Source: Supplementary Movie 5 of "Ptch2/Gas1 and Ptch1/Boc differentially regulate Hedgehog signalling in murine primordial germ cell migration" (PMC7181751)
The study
Primordial germ cells (PGCs), the precursors of eggs and sperm, migrate through the mouse embryo to the genital ridges. The authors test whether and how Hedgehog signalling, its receptors and co-receptors act in this migration.

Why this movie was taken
It is the solvent control (40 µM dimethyl formamide, DMF) in a set of six movies of random motility; the others received Hedgehog pathway agonists, antagonists or an inactive drug analogue. Genital ridges from E10.5 Stella-GFP mouse embryos were dissociated into single cells and plated, according to the methods, on a mitomycin-C-treated NIH3T3 feeder layer. Green is GFP from the Stella transgene and marks PGCs; somatic and feeder cells are unlabelled. The grey background appears to be transmitted light (not stated). Single panel, laser scanning confocal, one image every 15 min for 16 h (64 frames). No clock or scale bar is visible in the first and last frames.

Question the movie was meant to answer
How do isolated PGCs behave and move in culture without added Hedgehog agonist or antagonist?

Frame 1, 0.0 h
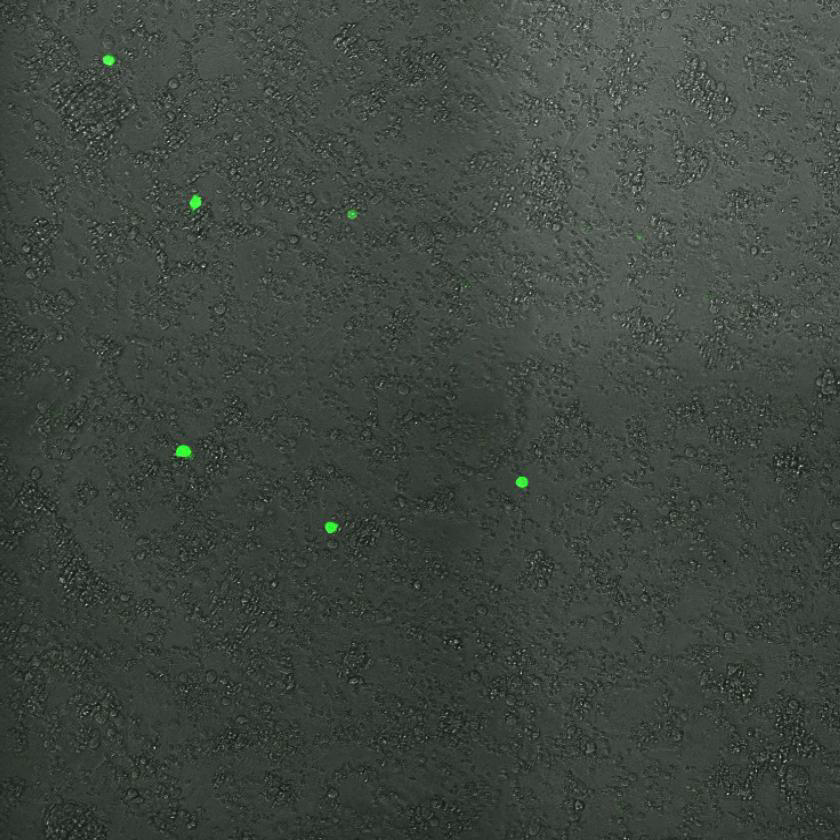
Primordial germ cells (PGCs) have been taken out of the embryo just as they would be colonising the genital ridges, so any movement must now come from their own motility machinery and whatever the surrounding cells supply. In the embryo, PGCs crawl individually, using actomyosin to protrude, grip and retract. Somatic cells support them with factors such as Kit ligand, which promotes survival and motility, and guidance cues bias their direction. Dissociation destroys the tissue's layout and any organised gradient, so this assay reads mainly random motility. DMF alone sets the baseline against which Hedgehog drugs are judged, although somatic or feeder cells could still secrete some ligand.

At the start, six clearly Stella-GFP-positive PGCs lie scattered and well separated among abundant unlabelled cells, which include rounded cells and granular clumps, probably dissociated somatic cells and debris over the feeder layer. Most PGCs are compact and nearly round, as expected of cells that have recently been dissociated and are weakly spread. Two are less symmetrical: one tapers at its ends, and another is domed with a small edge extension, suggesting early attachment or protrusion. One PGC is much dimmer, perhaps through lower reporter expression, declining health or a different focal depth. A single frame cannot show whether any is migrating.

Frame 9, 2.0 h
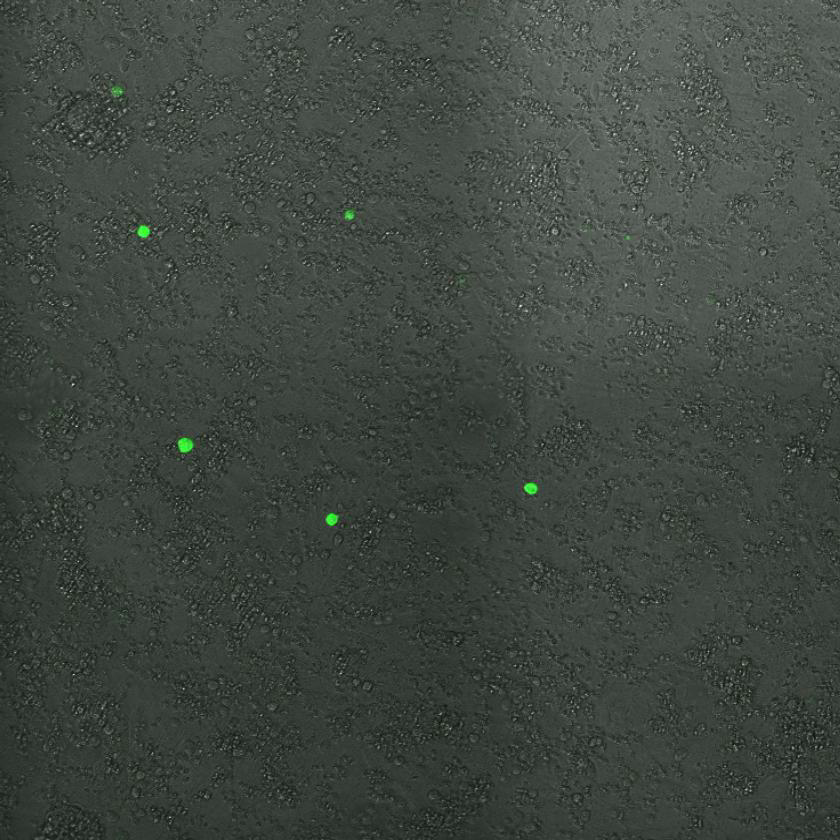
The PGCs are already moving very unequally in solvent alone, so at least some keep working motility machinery without added Hedgehog ligand. The cell that was tapered at the start crawls about four of its own diameters in a fairly persistent direction, fastest before 0.8 h and then more slowly. It becomes more compact as it goes, probably through cycles of actomyosin contraction and weak, short-lived adhesion. Its neighbours barely shift, which argues against stage drift or bulk flow.

The domed PGC and two other bright ones move by about a cell diameter or less, in differing directions, and the dim one stays put. The domed cell's edge extension therefore did not lead to sustained migration.

The uppermost PGC is nearly still for the first hour, then moves about two diameters, mostly between 1.2 and 1.8 h, to the edge of a granular clump while its Stella-GFP signal fades. It may have left the focal plane or be losing GFP as its health fails, and passive displacement remains possible.

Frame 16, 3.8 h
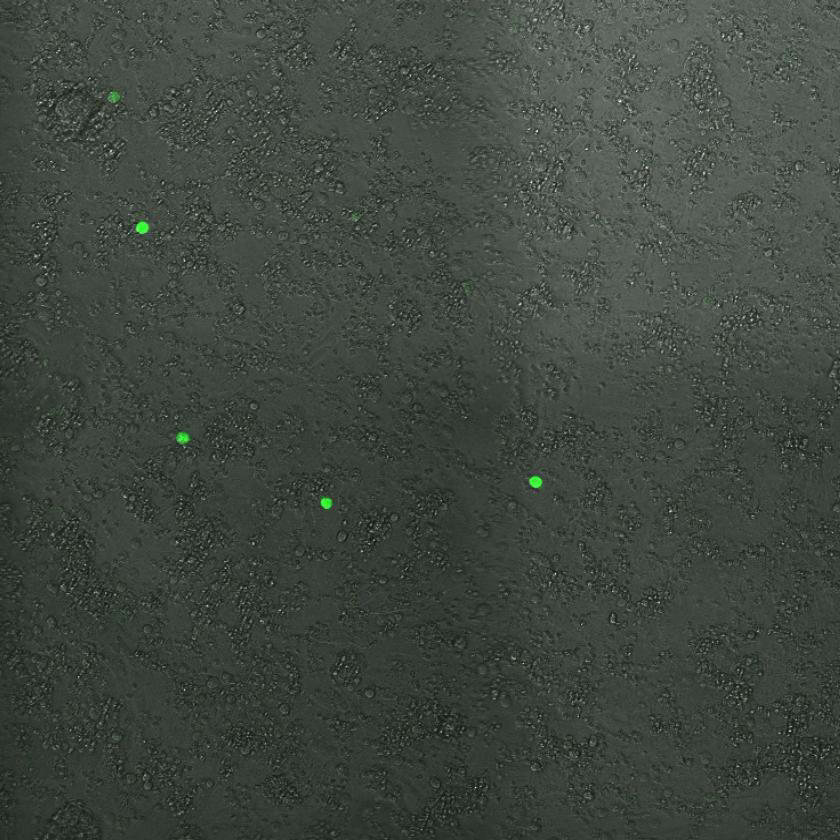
The PGCs have settled into slow, local motility: the four-diameter crawl of the first two hours has no counterpart here. The lowest PGC moves farthest, just over one diameter, with its quickest step at 2.2-2.5 h and then a slow creep. It leaves behind a rounded unlabelled neighbour that barely shifts, so this is probably its own crawling. The other bright PGCs shift less than a diameter, and one wavers back and forth. They remain rounded, suggesting that contraction without lasting grip yields little net travel, although feeder or somatic cells could also be nudging them.

The uppermost PGC almost loses its Stella-GFP signal around 3.2-3.5 h, then regains it by 3.8 h. That weakens the earlier suggestion of GFP loss through failing health and favours movement in and out of focus. The dim PGC fades over the same period to a faint remnant, and the larger left-hand PGC appears smaller and dimmer. Focus may contribute to both, so neither change establishes cell death.

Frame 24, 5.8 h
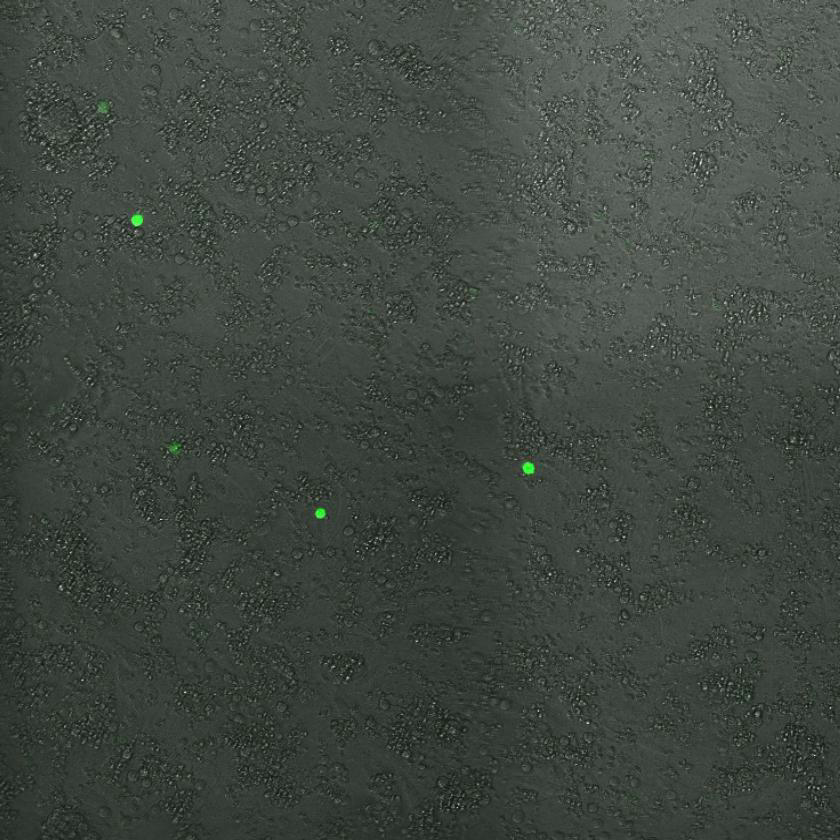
The PGCs remain motile without covering much ground. The right-hand cell drifts a little over one diameter, with brief back-steps, and the lowest moves slightly less, in a diverging direction, while a nearby unlabelled cell shifts against it, so neither bulk flow nor stage drift explains both. The bright upper-left PGC elongates, briefly bulges around 5.0 h, rounds up again and ends less than a diameter away. This suggests an active cortex, probably actomyosin-driven, whose protrusions rarely gain lasting grip.

Two PGCs seem to travel with the unlabelled cells around them. The uppermost shifts about one diameter alongside its neighbouring clump, by a similar distance and in the same direction. The dim PGC brightens slightly at 4.5-4.8 h, so it had not been lost, then fades again as it moves over a diameter among cells that gather into a clump around it. Contracting or rearranging somatic or feeder cells may be carrying both, so displacement here overstates self-propulsion.

The left-hand PGC creeps slowly as its Stella-GFP fades, while other PGCs stay bright. That argues against general bleaching or focus drift; it is probably leaving the focal plane or losing GFP through failing health, and these frames cannot separate the two.

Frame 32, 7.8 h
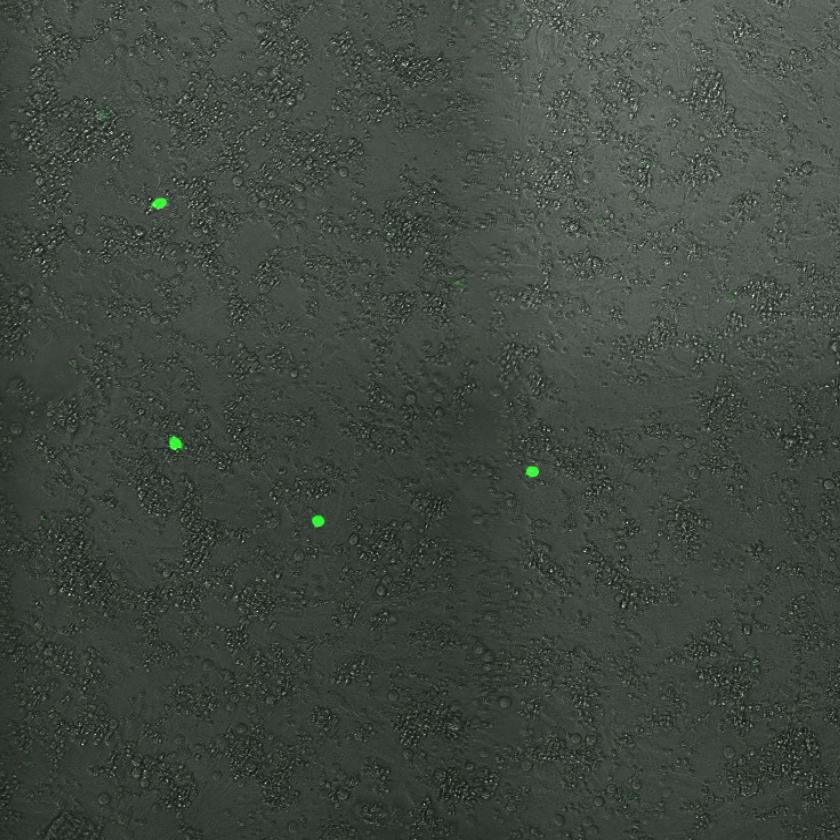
The upper-left PGC now crawls, the clearest migration since the first two hours, so solvent-treated PGCs can restart after hours of mostly local movement. It extends a short process at 6.2 h, still present at 6.5 h on the side toward which it travels, and advances until 6.8 h, when a small projection trails behind. This sequence fits protrusion, grip and rear retraction, probably powered by actomyosin. It then steps back and stalls near its new position, about two diameters from where it began, and ends elongated. The lowest and right-hand PGCs move less than a diameter, so drift does not explain the run.

The left-hand PGC fades further, then regains strong Stella-GFP between 7.5 and 7.8 h almost in place. That is too quick for new GFP to accumulate, so my earlier suggestion of failing health now looks unlikely: the cell probably moved vertically, over or under its neighbours, and flat tracking would miss this. The uppermost PGC dims meanwhile, and loss of focus or of GFP remains possible.

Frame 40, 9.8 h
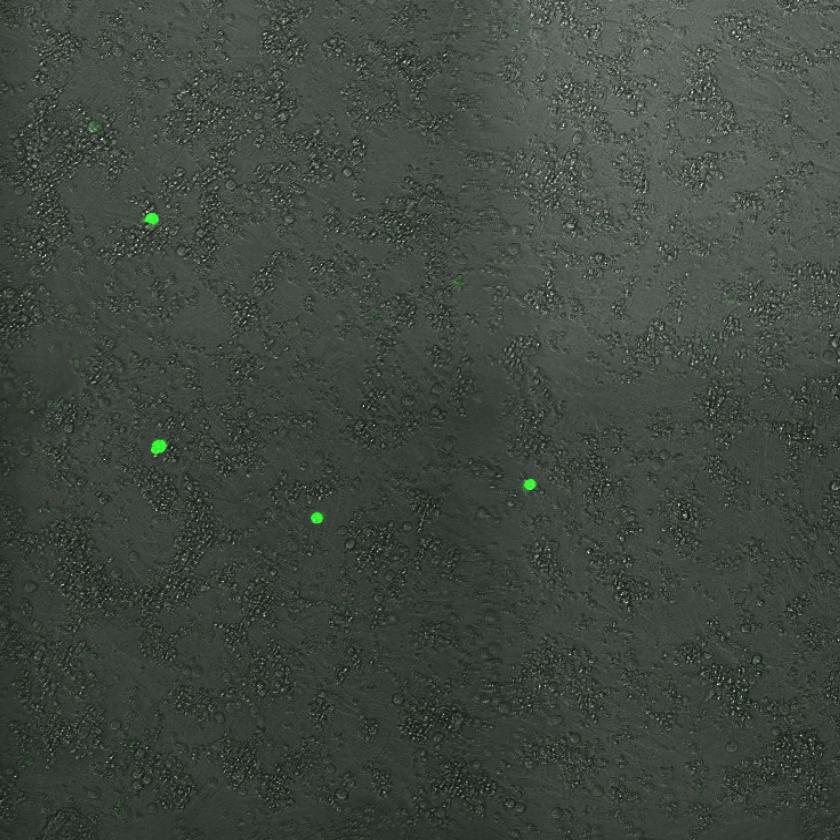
The left-hand PGC, fully back in focus, now shows an amoeboid style of motility: it changes shape and direction, then gains little ground. It shifts by nearly a diameter between 8.0 and 8.5 h, drawn out at one side, then turns. At 9.0 h it elongates with a faint extension on the side toward which it moves by 9.5 h, where it rounds up again. Protrusion followed by actomyosin contraction of the body probably drives this, and its net gain of just over a diameter understates the path travelled.

The upper-left PGC rounds up by 8.0 h, ending its run, and then creeps, while the right-hand PGC drifts steadily by about a diameter. The lowest barely moves, so shared drift cannot explain these differences.

The uppermost PGC shifts about a diameter within its clump and shows a clearer, though still dim, rounded Stella-GFP outline. Partial recovery again favours a change of focus over progressive GFP loss, but its health remains uncertain.

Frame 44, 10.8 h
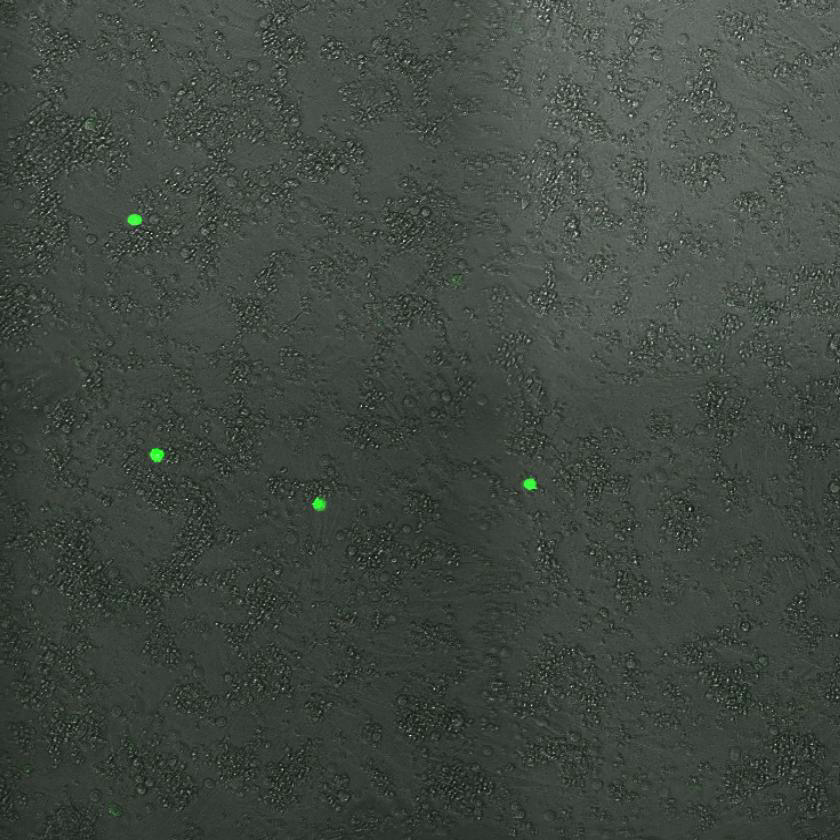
Two PGCs that had been nearly idle start crawling again, so in solvent alone motility comes in bouts separated by pauses, rather than splitting the cells into fixed movers and non-movers. The upper-left PGC holds still until 10.0 h, then advances steadily along the edge of a granular clump by about 1.4 diameters, stretched along its direction of travel. The lowest PGC waits until 10.2 h, lengthens toward the nearby clump and reaches its edge about a diameter away. Their different start times and directions argue against drift; actomyosin-driven protrusion with renewed grip probably moves both. One approach does not show that the clump attracts PGCs.

The left-hand PGC keeps reshaping: a corner protrudes at 10.0 h, the body shifts about half a diameter that way, broadens, then becomes compact. The right-hand PGC stays put, although it puts out small, short-lived projections on different sides between 10.0 and 10.8 h, so its cortex is active without producing travel. The uppermost PGC dims again with little displacement, leaving its health unresolved.

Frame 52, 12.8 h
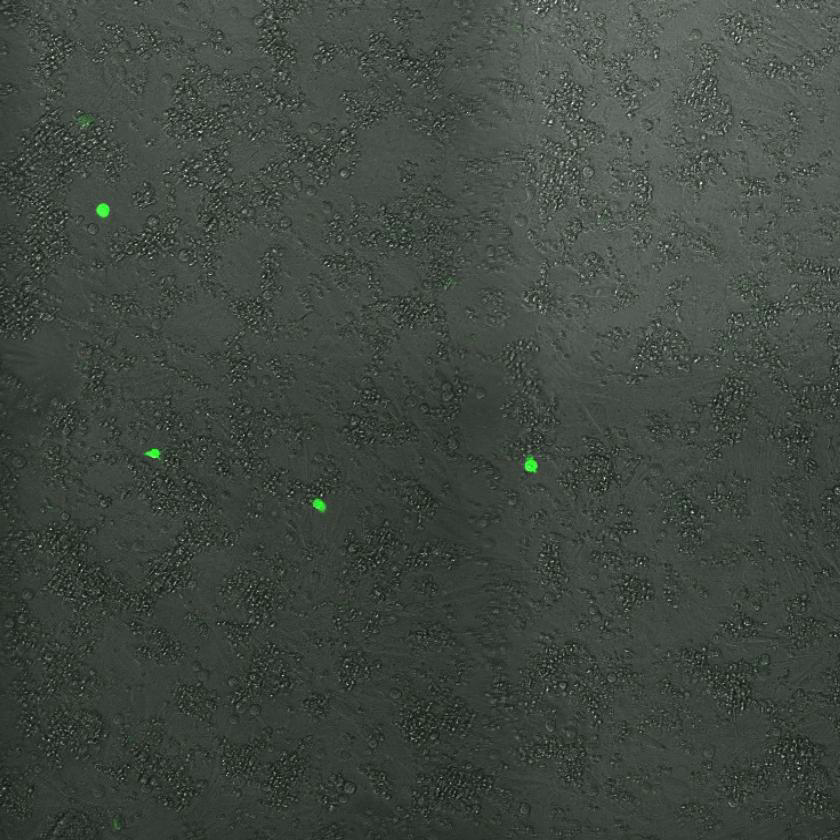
The lowest PGC probably divides. It rounds up at 11.2-11.5 h, becomes two-lobed at 11.8 h and appears as two separate round bodies at 12.0 h, each clearly smaller than the original cell. Rounding followed by a split within half an hour fits mitosis and cytokinesis, and PGCs proliferate at this age with a reported doubling time of 12.6 h (PMC5301161). From 12.5 h the pair looks like one elongated body no larger than the parent, as expected if two half-volume daughters press back together. No DNA or membrane marker confirms this, so a deeply constricted cell that relaxes remains possible.

Motility remains episodic. The upper-left PGC stretches and runs until 11.5 h, rounds up and pauses, then advances again by 12.5 h, gaining just over two diameters. It leaves the clump for open feeder surface, so clump contact is not needed for crawling. The right-hand PGC waits until after 12.0 h, then elongates and travels over a diameter in a different direction, to the edge of a clump.

The left-hand PGC sprouts points and settles into a tapered shape by 12.0 h, yet hardly moves: a sustained protrusion without enough traction, probably. The uppermost PGC's signal again flickers back, favouring focus changes.

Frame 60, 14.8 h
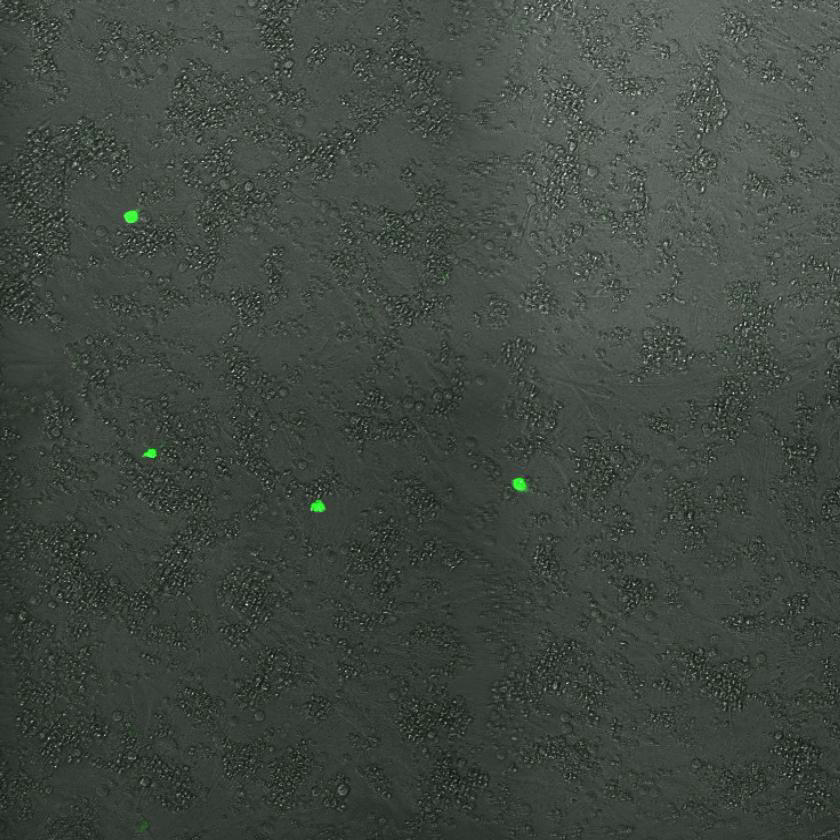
The PGCs keep moving in separate bouts, and two of them show the steps of crawling quite clearly. The upper-left PGC idles until 13.8 h, lengthens at 14.0 h toward its direction of travel, moves most of about two diameters by 14.5 h with a corner still pointing forward, then slows and becomes compact. The right-hand PGC backs away from the clump edge by about a diameter between 13.0 and 13.5 h, elongated. At 14.0 h it holds two faint processes at once, keeps one, and its body steps toward that side by 14.5 h, as if competing protrusions decide its direction. Its net gain is about one and a half diameters. Actin-driven protrusion, temporary grip and actomyosin contraction probably produce both runs.

The left-hand and lowest PGCs reshape without travelling. The left-hand one keeps its taper. The lowest, probably two daughters pressed together, widens, becomes mottled and lobed and ends with a scalloped edge, which could be the pair's outline or blebbing; the two bodies do not separate again.

The uppermost PGC's Stella-GFP flares as a small spot at 13.2 h and is almost gone by 14.8 h, leaving focus and reporter loss unresolved. A dim GFP-positive object at the lower edge shifts about two diameters, possibly an out-of-focus PGC.

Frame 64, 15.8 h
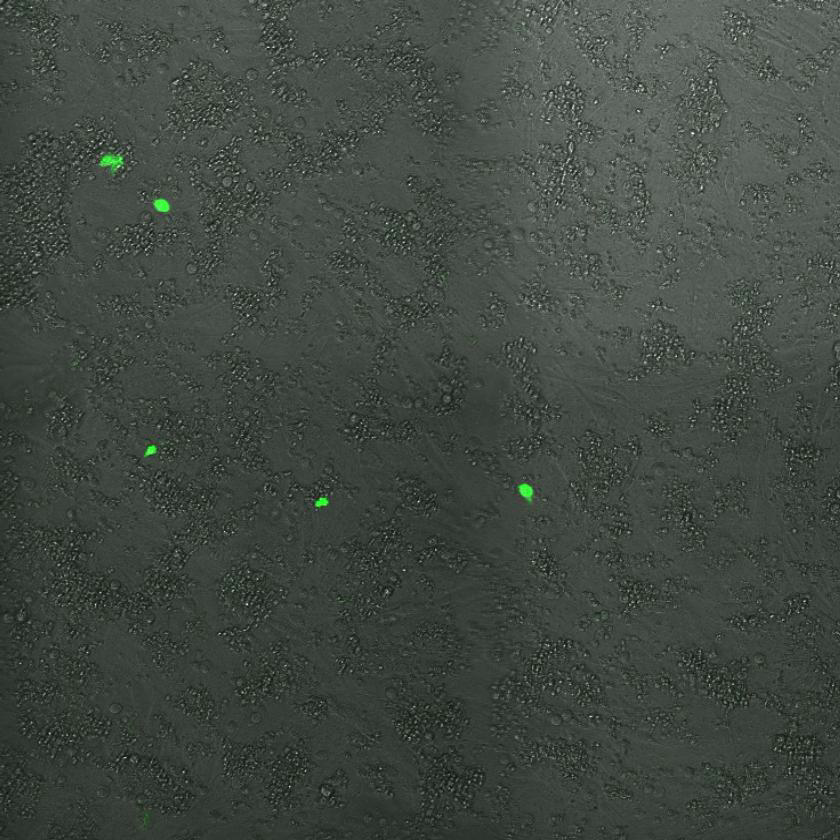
The upper-left PGC keeps crawling in solvent alone, so motility lasts to nearly the end of the 16 h. It covers about two diameters, fastest around 15.2 h. It starts slightly drawn out with a faint extension on its leading side at 15.0 h, makes its fastest step as it rounds up, and is oval again by 15.8 h. A short protrusion followed by actomyosin contraction with modest grip probably moves it.

The uppermost PGC probably comes back into view within the neighbouring clump. A speck appears at 15.0 h close to its last faint signal, becomes a bright, irregular body by 15.5 h and a ragged, patchy one by 15.8 h. New GFP would hardly build up so quickly, so a change of depth inside the clump is likelier, although another PGC hidden there could be the source. It also shifts over a diameter, perhaps crawling out or being carried. Its patchiness could be uneven focus, blebbing or breakdown, so its health is uncertain.

The right-hand PGC elongates by 15.2 h, steps back slightly, then rounds up with a small projection, gaining under a diameter. The left-hand PGC still barely travels, its taper swinging around. The lowest looks smaller and two-lobed without separating, as a pair of pressed daughters, shape change or partial loss of focus could explain.

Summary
Isolated PGCs kept their own motility for nearly 16 h in solvent, presumably by actin protrusion, temporary grip and actomyosin contraction, supported by surrounding cells. They crawled in separate bouts. The upper-left PGC travelled about four diameters by 2.0 h, stayed mostly local, ran again at 6.5-6.8 h and repeatedly after 10.0 h. It was more than six diameters from its start at 12.5 h, then doubled back and ended little over two diameters away. The right-hand PGC moved in different directions after 12.0 h and finished within a diameter of its origin. The lowest and left-hand PGCs reshaped more than they travelled, each gaining roughly two diameters. The lowest rounded up, became two-lobed and appeared as two round bodies at 12.0 h, so it probably divided, with the daughters then pressed together.

The uppermost PGC moved partly with its clump, flickered and almost vanished by 14.8 h. The GFP-positive cell emerging close by from 15.0 h is probably this cell returning to focus. The dim PGC stayed faintly visible until about 6.5 h while unlabelled cells gathered around it.

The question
The movie answers this partly. Without added Hedgehog drugs, isolated PGCs survive for hours, stay mostly compact, change shape, probably divide and crawl intermittently, with little net gain and no shared direction. Each covers roughly 0.7-1.5 of its own diameters of path per hour. The frames at 0.0, 3.8, 9.8, 12.8 and 15.8 h show the upper-left PGC's runs and reversal while the others move far less. The intermediate frames at 6.2-6.8 h and 14.0-14.8 h show protrusion followed by body movement.

Only four PGCs can be followed for most of the movie, and vertical movement is missed. Ligand from feeder or somatic cells could contribute, so independence from Hedgehog is not shown. In the companion movie with the inactive analogue, five PGCs moved at a similar rate for their size, but so few cells per movie cannot establish a drug effect.

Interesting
First, motility switches between runs and pauses. PGCs may alternate between states of strong and weak grip. I am fairly confident of the bouts, but not of the cause. Actin and adhesion reporters, tracked in three dimensions, would test it.

Second, PGCs become less rounded late on, with tapered, two-lobed and irregular bodies at 12.8 and 15.8 h. This could mean improving attachment, or stress and blebbing; the two-lobed one may instead be a daughter pair. The change is clear in several cells, its meaning uncertain. Imaging a membrane label with a viability dye, with and without myosin inhibition, would separate these.

Third, the unlabelled cells gather from scattered material into larger clumps, leaving open feeder areas by 9.8-15.8 h. Somatic cells may be reaggregating through adhesion, carrying or hiding PGCs. The clumping is clear; the cell identity and the effect on PGCs are guesses. Labelling somatic cells, blocking cadherins and comparing PGC tracks on feeders alone would test this.

